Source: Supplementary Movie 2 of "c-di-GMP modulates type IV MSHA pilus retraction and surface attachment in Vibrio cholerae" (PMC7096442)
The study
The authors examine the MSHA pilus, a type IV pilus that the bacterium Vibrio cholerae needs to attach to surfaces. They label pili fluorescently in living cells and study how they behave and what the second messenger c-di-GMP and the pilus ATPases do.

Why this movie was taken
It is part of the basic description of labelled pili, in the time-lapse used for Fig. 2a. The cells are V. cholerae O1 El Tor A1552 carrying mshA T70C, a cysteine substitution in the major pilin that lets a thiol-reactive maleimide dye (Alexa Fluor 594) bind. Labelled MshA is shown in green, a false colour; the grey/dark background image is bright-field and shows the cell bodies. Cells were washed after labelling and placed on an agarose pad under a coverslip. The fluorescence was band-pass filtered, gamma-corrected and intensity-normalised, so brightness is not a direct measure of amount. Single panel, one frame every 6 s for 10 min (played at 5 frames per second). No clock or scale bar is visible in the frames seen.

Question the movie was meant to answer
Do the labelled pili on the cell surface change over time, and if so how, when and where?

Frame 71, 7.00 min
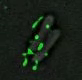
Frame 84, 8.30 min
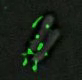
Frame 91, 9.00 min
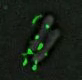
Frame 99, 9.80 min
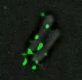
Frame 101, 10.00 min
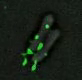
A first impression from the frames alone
Long pilus is sharp but shortened, then a stub, then gone within about 24 s: probable fast retraction after minutes at constant length. Frames: the pilus holds its length through many swings (4.4 to 9.3 min), is sharp but about a fifth shorter at 9.6, a faint stub at 9.7, a weak spot at the envelope at 9.8, and absent at 10.0. In earlier dimmings the basal segment stayed visible and full length returned. Inference: loss toward the base fits retraction of an MSHA pilus, probably by PilT. It contrasts with swings that only mimic shortening. Detachment, tilt out of focus or a swing over the pole remain open because the movie ends.

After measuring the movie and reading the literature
Labelled pilus vanishes into cell: published retraction example
One hair-like fibre on a cholera bacterium shrinks to its base and disappears in about half a minute at the end of the film, and this is the same event the authors already printed as their example of pilus retraction.

First, what could not be tested: the film ends two frames after the pilus disappears, there are no z-stacks or raw images, and no delta-pilT movie is supplied. A check for labelled pilin returning to the cell body found no rise, though the images are too processed for that to weigh much.

Within those limits the event is real. One pilus beside the free pole of the left rod, about 17.5 px (roughly 1.5 um) long in frames 66-86, measures 14.8, 7.8 and 5.8 px in frames 97-99 and is then gone. The outer part is lost first and the base last. The base was visible in 97 of 97 frames before the event and lost in both final frames. Four of five neighbouring structures changed by at most 6%; one small dim spot also fell. A global focus, bleaching or scaling change is therefore unlikely.

The first reader's contrast with earlier swings is too strong. The pilus dimmed below half signal in six episodes, and five recovered at least partly. At frames 49 and 55 it looked as short as at frames 98-99. Shortening and stubs alone would not show retraction; the loss of the base does most of the work.

Two of three other movies contain a comparable event, one followed pilus each. In Movie 4 a polar pilus shortens to a cap and stays absent for 12 frames while a free fibre keeps its length, although that pilus too had dimmed and re-brightened beforehand. In Movie 3 a pilus shortens to its base. Movie 5 shows extension.

Retraction is the best reading, about 82%. A tilt or swing across the cell, about 12%, is the main rival: a faint streak lies on the pole in the last frames, but the sharper published panel does not show it. Detachment is about 5%. That PilT drives this event is inferred from the paper's delta-pilT assays and from PilT depletion in PMC9815625. The trigger is untested; imaging-induced retraction, described in PMC9815625, is a candidate, with this strain reported as less sensitive.

Nothing new remains. Fig. 2a prints this pilus, arrowed, at 0-90 s, matching frames 86, 92, 97, 98, 99 and 101, and the text, legend and movie index call it MSHA retraction. Figs. 1, 3 and 4 and the reporting summary add nothing about it.

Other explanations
(a) Tilt out of focus or swing over the cell, about 12%. For: 5 of 6 dimmings recovered; a faint green streak lies on the pole at frames 99-101 (excess 19-28, luma +7 to +10). Against: base loss in 2 of 2 final frames versus 0 of 97 before; the sharper Fig. 2a 90 s panel shows no such streak, though it has a faint green tint at the pole edge. 
(b) Detachment, about 5%. For: only two frames follow, and a fibre lost out of plane would not be seen. Against: distal-first loss with the base last, no free fibre. 
(c) Bleaching, drift or display scaling, about 1%. Against: four of five neighbours stable. For: one small dim object fell 402 to 162. 
(d) Motor-independent depolymerisation: a form of retraction not separable here; unlikely because PilT-depleted cells kept their pili (PMC9815625).

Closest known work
Nearest: PMC7096442 (source, opened), Fig. 2a: the same event in the same movie. Nothing is left as new. 
PMC9815625 (opened): same mshA T70C labelling; PilT-dependent 'imaging-induced retraction' of MSHA pili within 3 min at 3 s intervals; A1552, the strain here, much less sensitive than E7946. Differs in strain and imaging; gives a possible trigger, untested here. 
PMC8282333 (opened): labelled MSHA pili, growth but no retraction and no body fluorescence gain under its conditions. 
PMC6762196 (opened): PilT/PilU in MSHA by functional assay. 
PMC5207764, PMC6821130: search results only, not opened.

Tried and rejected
Skeleton length was noisy (spurs), so straight-line extent and clipped signal were preferred. Cell-body label rise: none found. First Movie 4 free-fibre window missed the fibre and was redone. Counting fixed-mask losses in Movie 4 (13 of 47 objects below 20% of starting signal, 17 above 80%) was not used as a retraction count, because swinging or moving pili also leave a fixed mask. First script failed on a missing module.

